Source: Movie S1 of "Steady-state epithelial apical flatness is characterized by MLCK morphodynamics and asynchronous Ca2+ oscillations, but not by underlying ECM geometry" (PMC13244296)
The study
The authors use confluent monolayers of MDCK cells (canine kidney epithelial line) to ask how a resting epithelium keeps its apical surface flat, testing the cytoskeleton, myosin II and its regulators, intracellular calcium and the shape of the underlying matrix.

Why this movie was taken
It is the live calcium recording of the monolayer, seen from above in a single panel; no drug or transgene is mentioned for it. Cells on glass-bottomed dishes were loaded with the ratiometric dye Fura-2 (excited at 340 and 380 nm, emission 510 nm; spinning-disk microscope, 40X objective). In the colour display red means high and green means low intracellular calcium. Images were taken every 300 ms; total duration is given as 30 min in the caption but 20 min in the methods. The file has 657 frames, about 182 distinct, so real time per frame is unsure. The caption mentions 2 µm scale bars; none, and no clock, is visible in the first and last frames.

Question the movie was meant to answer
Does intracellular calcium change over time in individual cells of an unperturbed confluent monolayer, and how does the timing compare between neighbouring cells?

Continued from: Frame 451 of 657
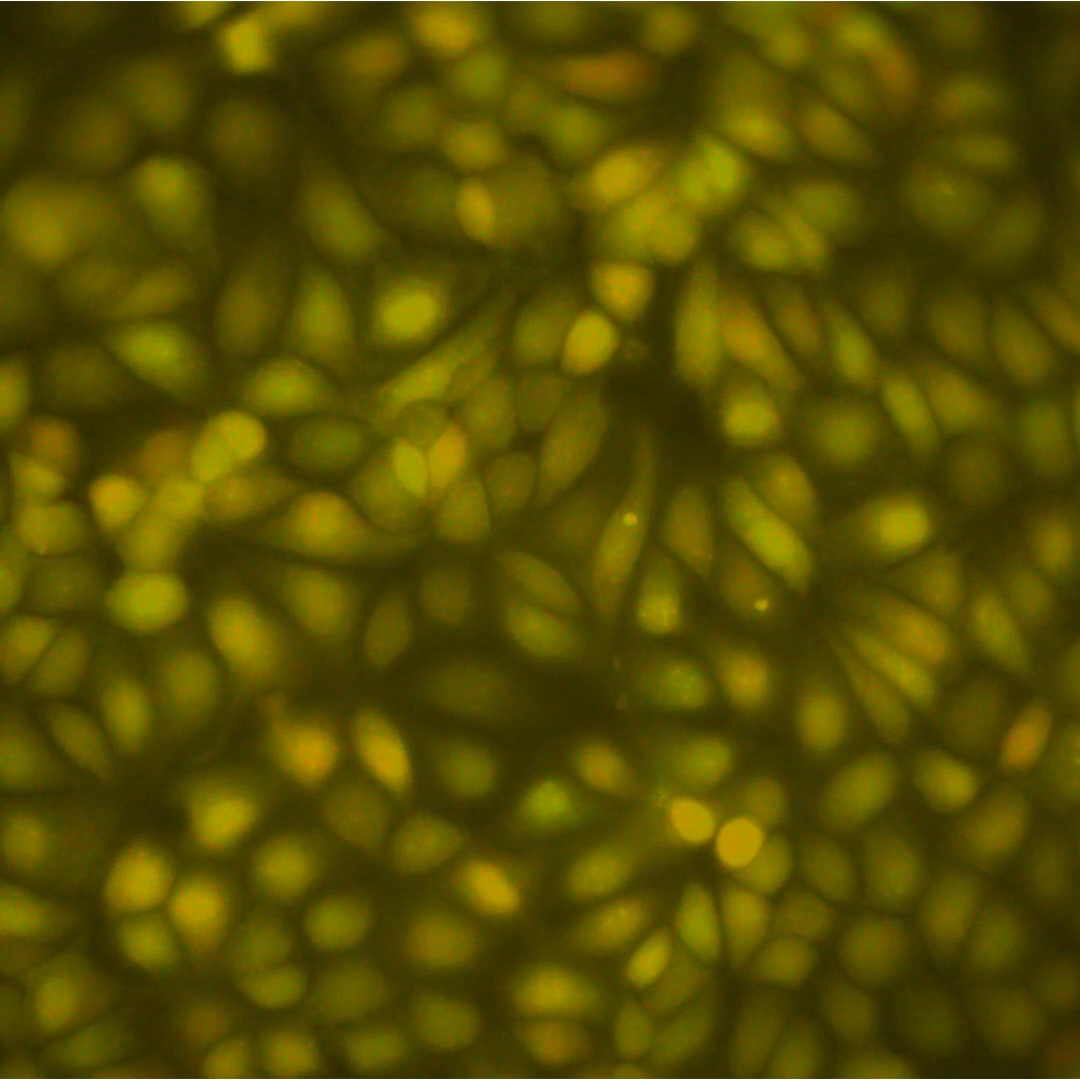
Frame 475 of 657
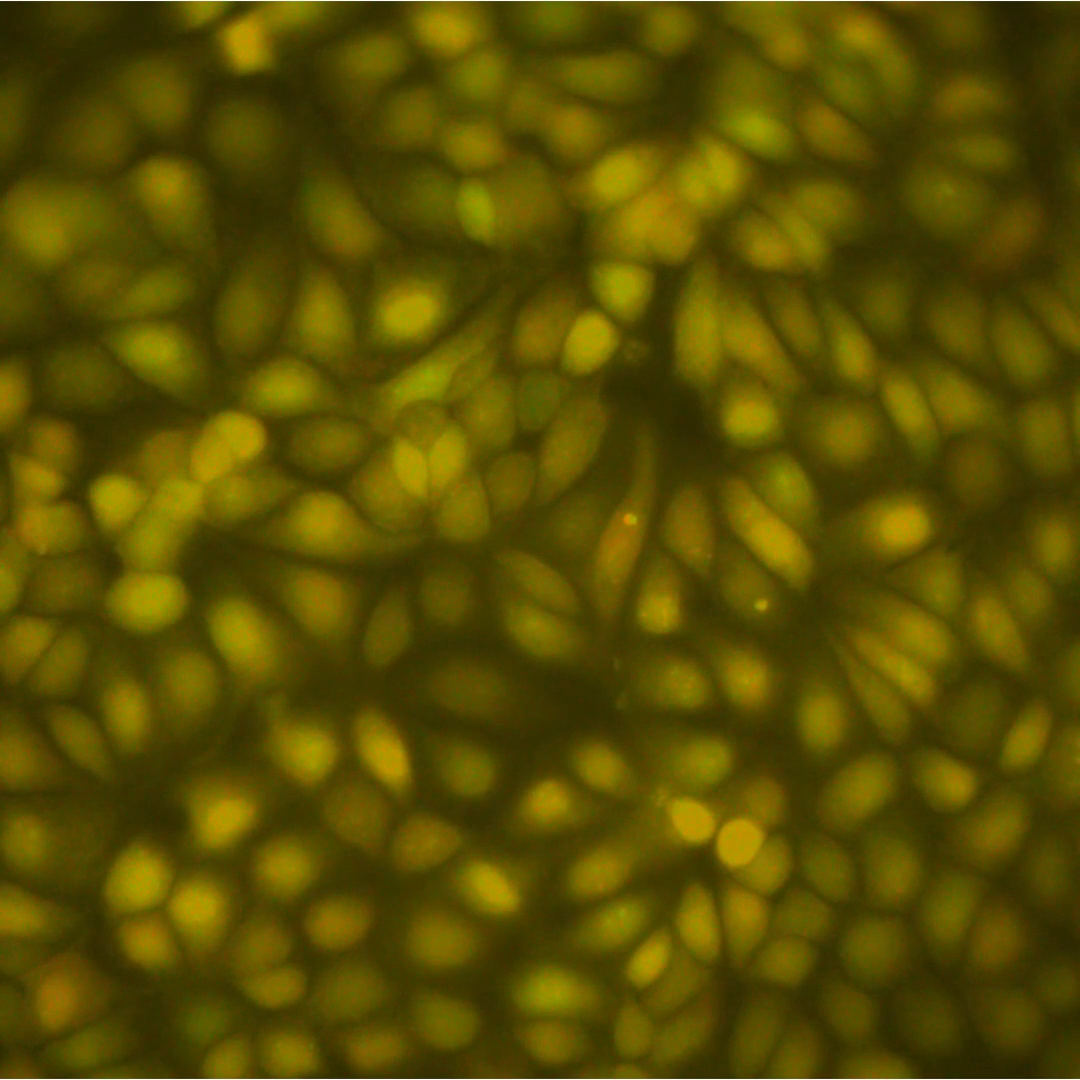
The monolayer's cells traded places around mid-level calcium in a single step: many that had been high or low came back, while others left it. The central touching pair, split before, converged as its low cell rose and its higher one fell, consistent with separate resetting by pumps and leaks or with calcium evening out through gap junctions. The elongated cell near the upper edge and another near the right edge both cleared their high calcium.

The small oval cell in the upper middle fell back to clearly low, so its recovery did not last; a low state that recurs probably reflects its own balance of pumping and entry. A slender cell below the dim area and a spread cell in the lower left rose, probably through store release or membrane entry. Right of the dim area, an elongated cell rose from low as its upper neighbour fell to low, yet the lower rounded pair barely changed, so timing between neighbours still follows no rule. No cell became very high, and outlines held.

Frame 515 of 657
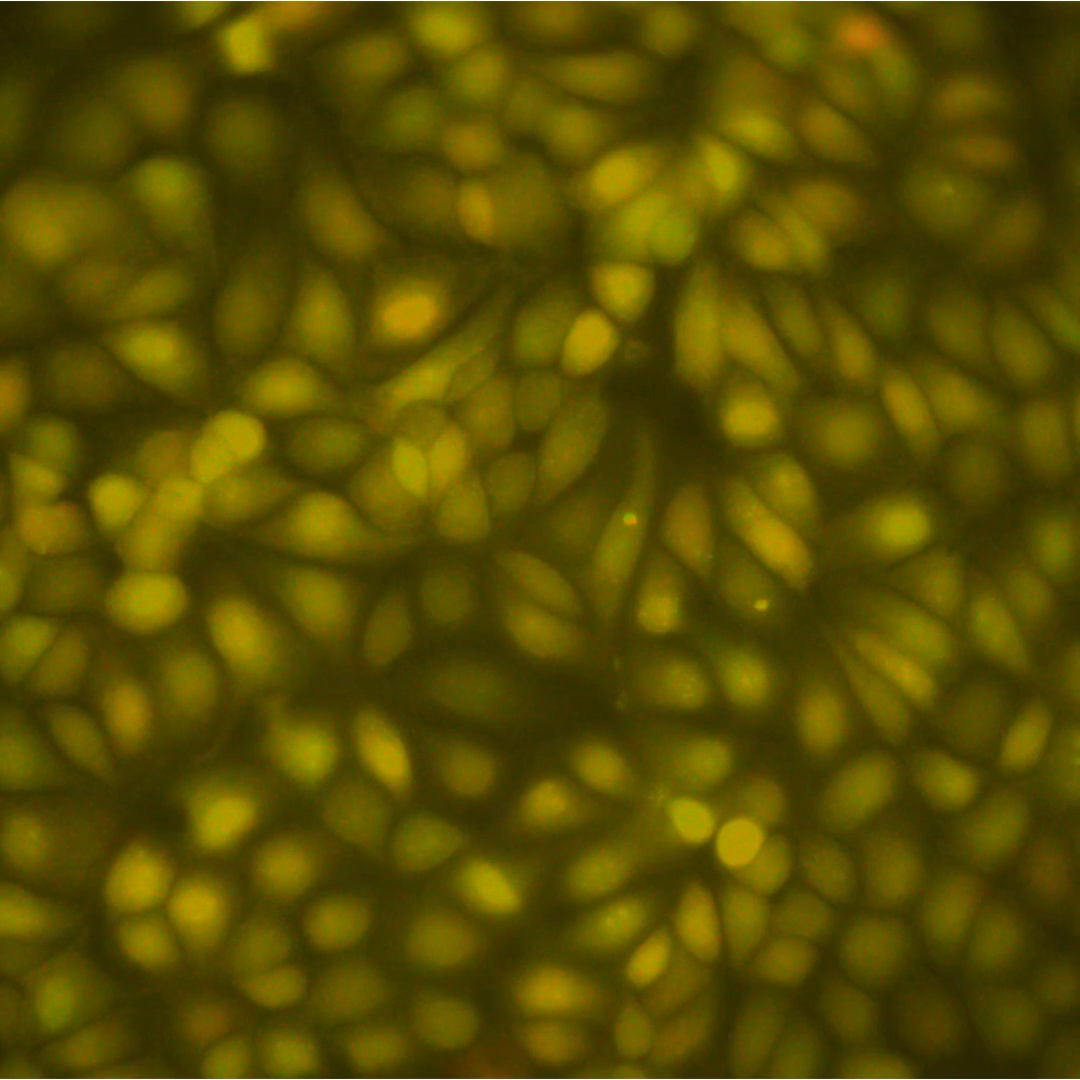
One cell in the upper cluster built a strong calcium transient in two stages, first to high and then to very high, about 1.5 times its usual displayed ratio, before returning toward mid-level. It is the first strong rise here caught in two successive images. An initial store release followed by more release or store-operated entry could produce such a staged rise. Cells on either side dipped during its first rise, and one recovered as it peaked, so again no wave spread. The cell just below fell low as the peak cleared, which might be weak coupling or chance.

Near the upper right corner, a cell that had been low became very high in the latest sample. The small oval cell in the upper middle switched from clearly low to raised and stayed there. In the central pair, one cell rose alone, then eased as its partner fell.

Outlines held through all three sampling steps, so no large contraction accompanied these changes.

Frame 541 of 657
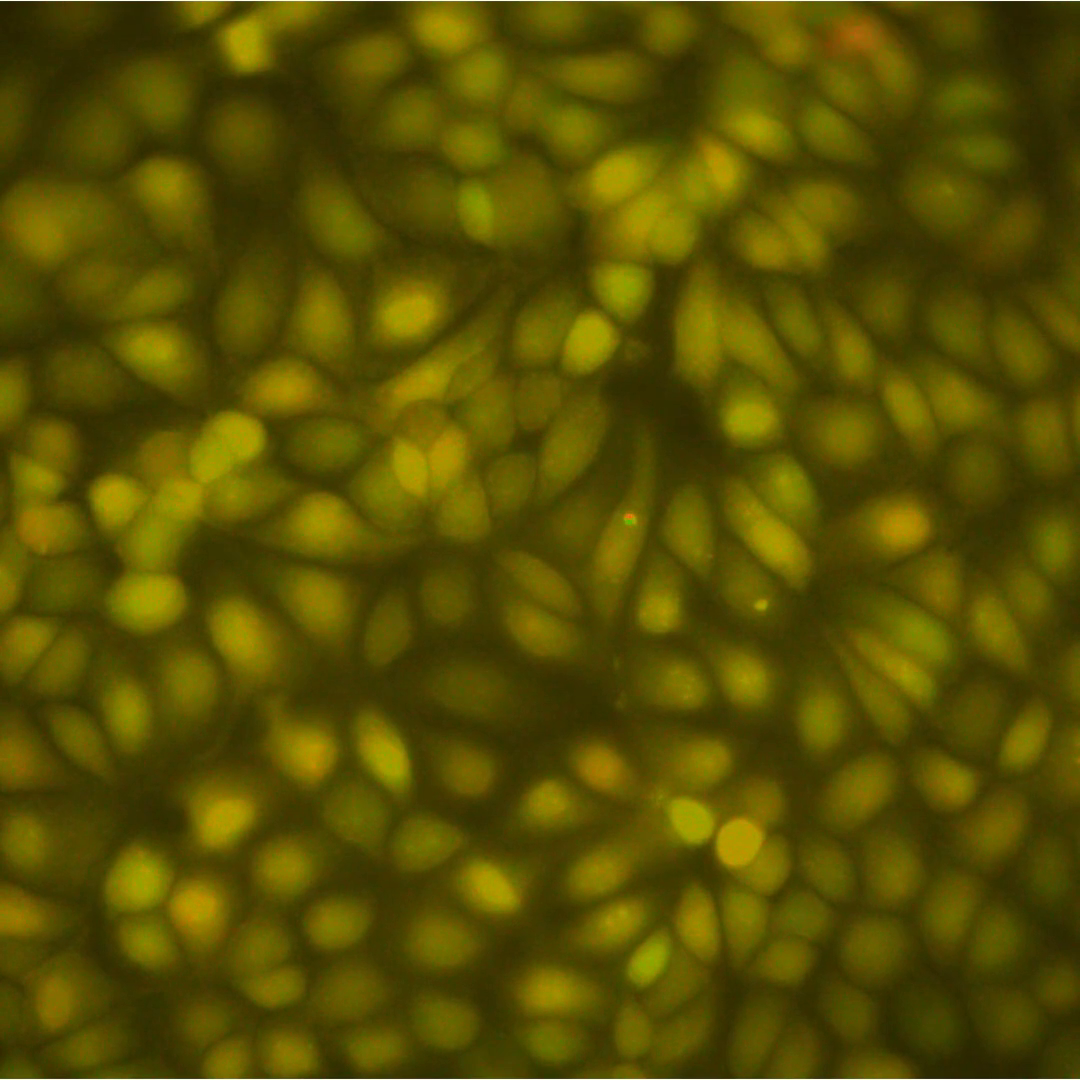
Another of the monolayer's cells has fired a strong calcium transient more than once: the cell near the upper right corner cleared its very high level, then became high again one sample later, though less intensely. The repeat came far sooner than in the small central cell. It fits stores that refill and release again, or channels that reopen, and argues against lasting damage.

In the upper cluster, the cell that had just fired the two-stage transient first returned near mid-level, then dropped to very low calcium, the deepest fall so far, about 36% below its usual ratio. A delayed undershoot after a large load would fit. Neighbours on both sides and the rounded cell below rose in that image. It then recovered as the rounded cell swung to low, so opposite changes in touching cells are again reversible. Weak exchange of a messenger is possible, but independent timing explains them as easily.

The small oval cell in the upper middle fell in two stages from raised to low, whereas a cell to the right of centre rose from low to high and stayed there. Two elongated neighbours near the right edge fell together, and the central pair swapped levels before both rose. Outlines held, so no large contraction is evident. Changes fell at two sampling steps.

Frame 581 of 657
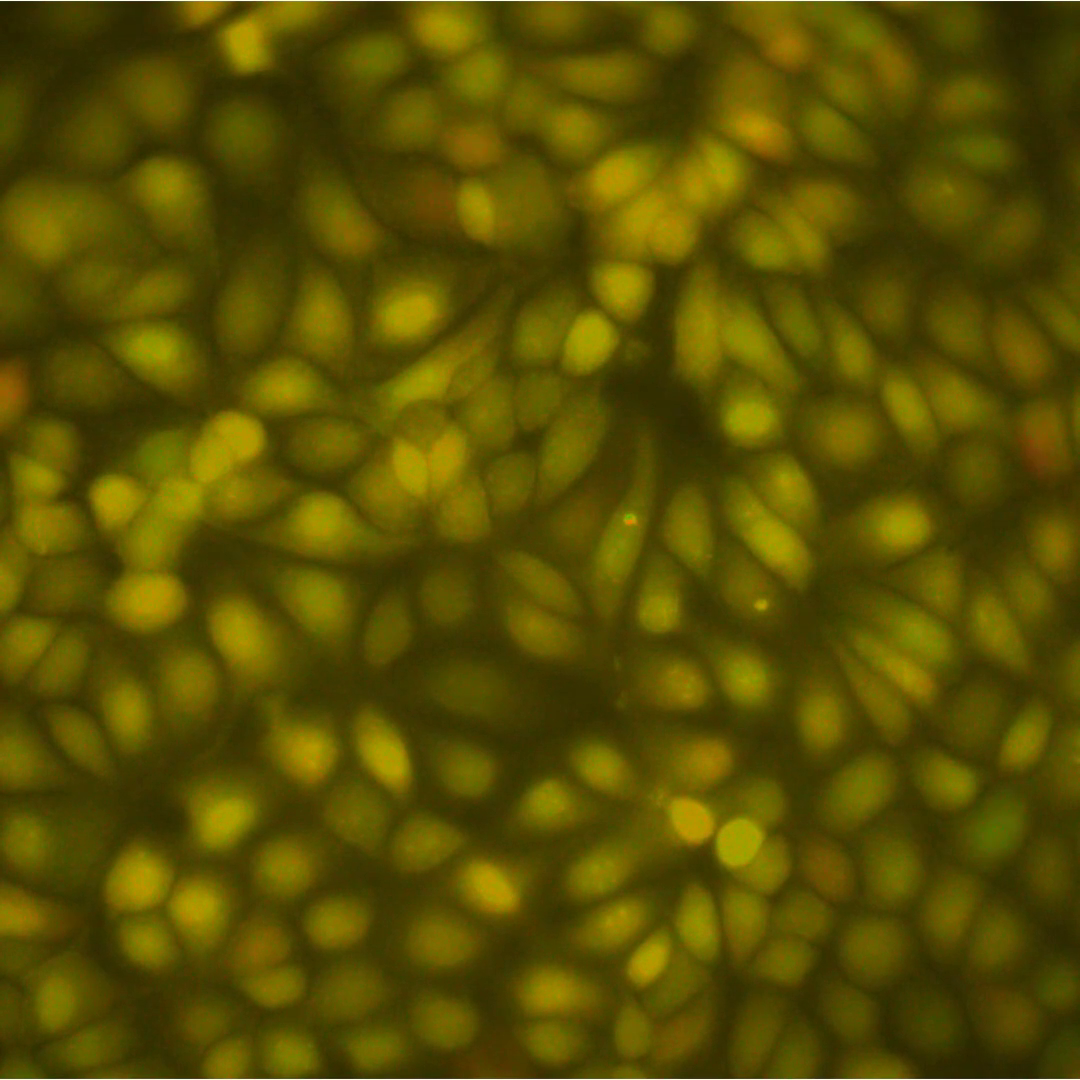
The monolayer's cells are still producing separate calcium transients, but near the right edge the order hints at local spread. One cell there rose from low to high and then eased as the cell just above it became very high, while the next cell up rose slightly. A messenger passing through gap junctions, or released ATP, could produce this sequence; one occurrence among so many fluctuating cells may still be chance, and no broader wave formed.

Around the small oval cell in the upper middle, that cell recovered from low as the cell above it went high, and the dim cell beside them rose one step later. In the upper right, two elongated neighbours rose together from low; one then fell back to low and the other to intermediate.

The lower rounded pair swapped levels, and a cell toward the lower right fell from high to low, probably through strong pumping. The strong repeat transient near the upper right corner cleared. Outlines held, and changes fell at two sampling steps.

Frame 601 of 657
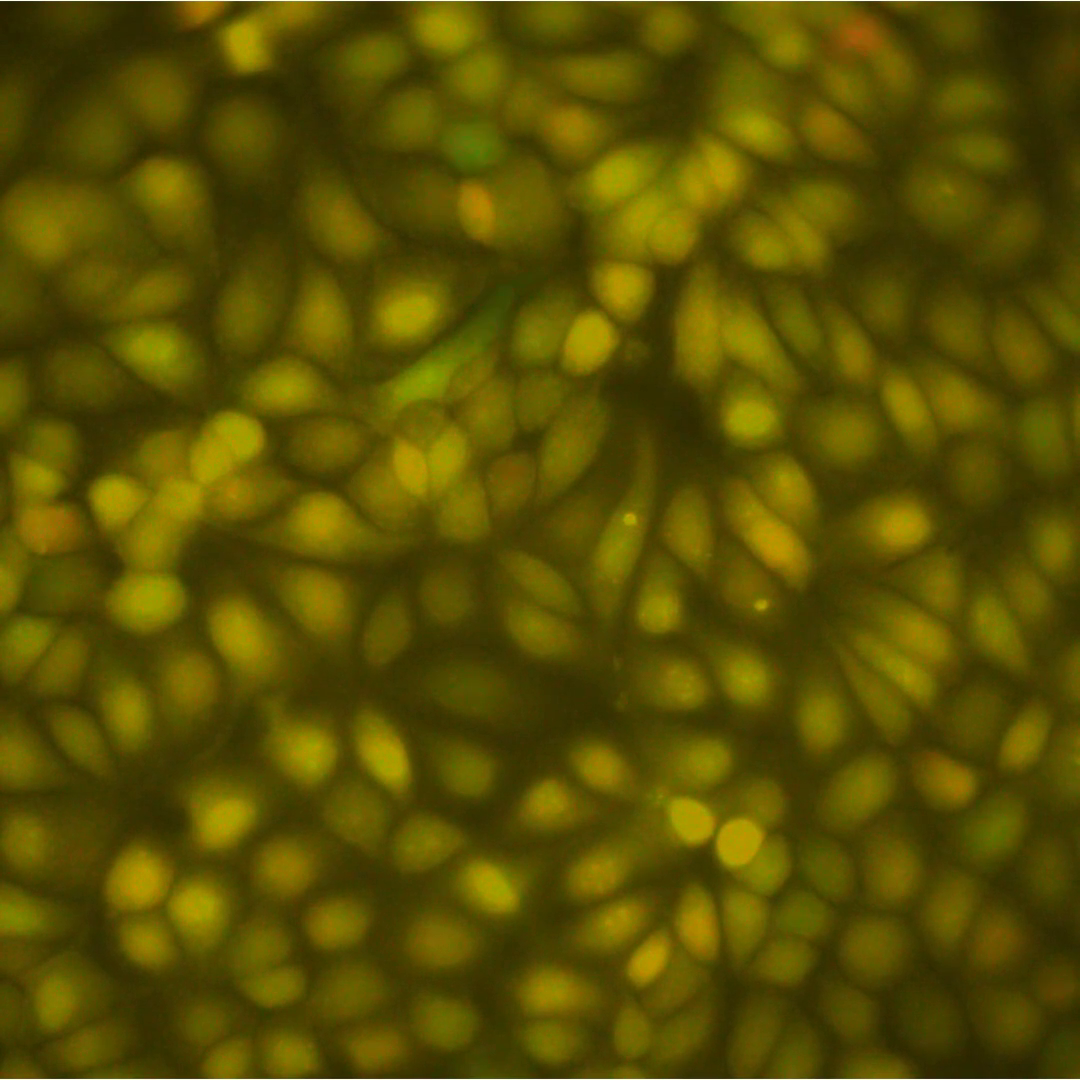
A strong calcium transient swept through one slender, elongated cell left of the dim area: it rose along its length, most at its narrow end toward the dim area, then the whole cell dropped to clearly low one sample later. Rapid store release or channel opening followed by strong pumping fits, and the low ending again supports a pump-driven undershoot. A rounded cell nearby rose modestly with it and stayed raised, but the cells between them changed little, so no wave is evident.

The very high cell near the right edge cleared and ended slightly low. Its earlier rise did not spread onward. The cell near the upper right corner, low after its two earlier transients, went directly to very high for a third time, so this cell fires repeatedly while most of the sheet shows no strong transient at all. In the upper middle, the dim cell fell from high to low and recovered, while the cell above the small oval one declined in stages to low as the oval cell rose.

The lower rounded pair swapped levels again, then converged, so opposition is still temporary. Outlines held, and changes fell at two sampling steps.

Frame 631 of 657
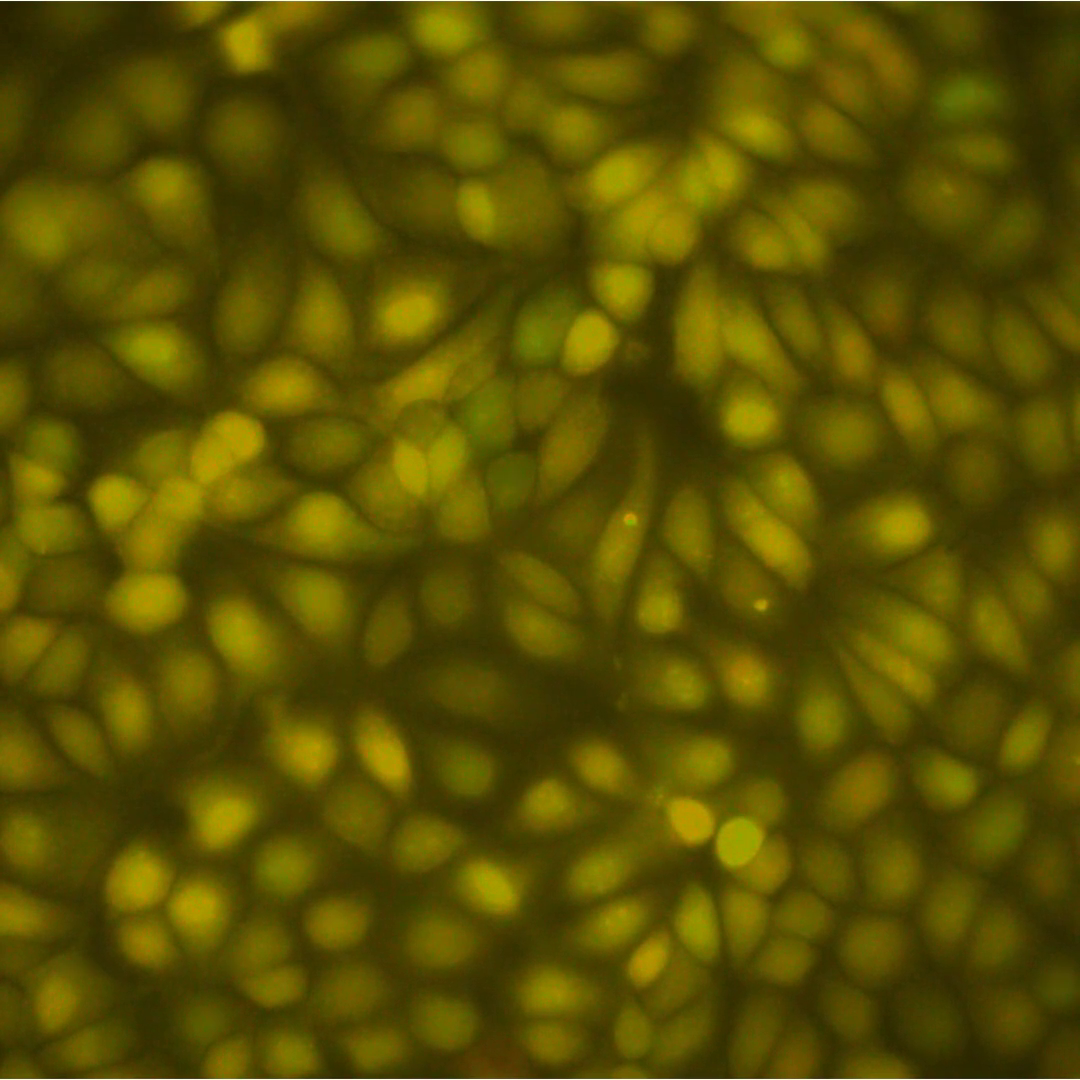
A group of cells between the slender cell and the dim central area changed calcium nearly together, one of the better hints of local coordination so far. The small rounded cell there, already modestly raised, became very high. In the same sample the slender cell rebounded from low to high, and the cell beside the bright rounded one at the dim area's edge went high. One sample later the first and third were clearly low, a cell between them had also dropped, and the slender cell was near intermediate. Gap-junction messenger or released ATP could link them, but another cell between them stayed near mid-level, so chance remains possible and no wave crossed the sheet.

The very high cell near the upper right fell to low and then recovered, again fitting pump-driven undershoot and refilling. A high cell in the left cluster dropped low and partly recovered. The lower rounded pair diverged again, one low and one slightly raised. Outlines held, giving no sign of a large contraction; two sampling steps carried these changes, so who led is unresolved.

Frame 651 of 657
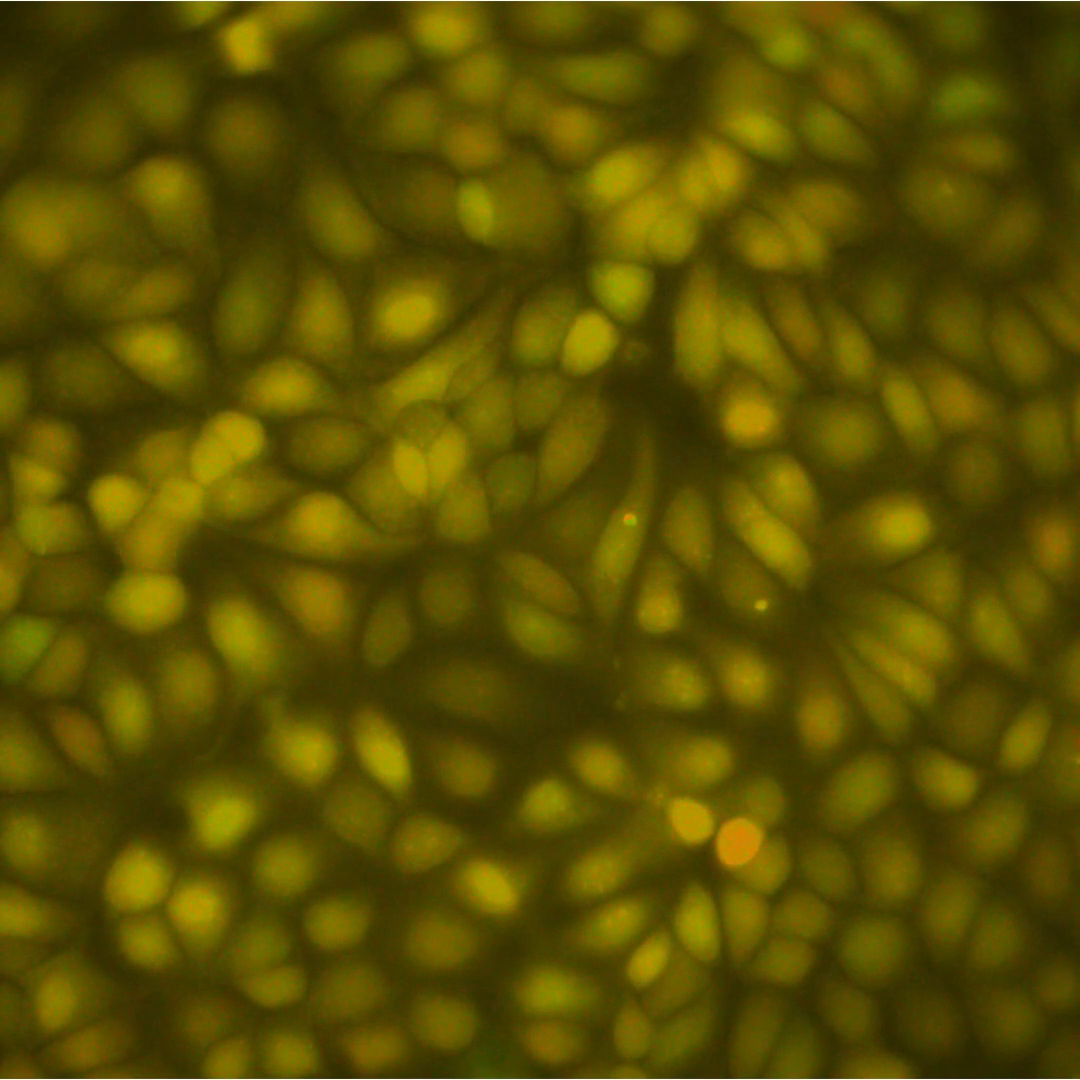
One rounded cell of the lower pair swung from low to strongly raised calcium, about 1.35 times its usual displayed ratio, while the partner touching it stayed slightly raised. If gap junctions passed a strong signal between them, the partner should have responded, so this rise was probably the cell's own, from store release or membrane entry. The pair has more often moved the same way than opposed, however, so a weak shared influence is not excluded.

The cells left of the dim area that had fallen together did not recover together: two returned to near intermediate, but the third remained low. Their earlier shared fall therefore need not mean lasting coordination. The rounded cell right of the dim area rose to high, whereas a rounded cell in the upper cluster fell to low and the small oval cell in the upper middle stayed slightly low. In one touching elongated pair below the central region, one cell rose as the other dropped.

All these changes fell in a single sampling step, so no order can be read. Outlines held, giving no sign of a large contraction even in the strongly raised cell.

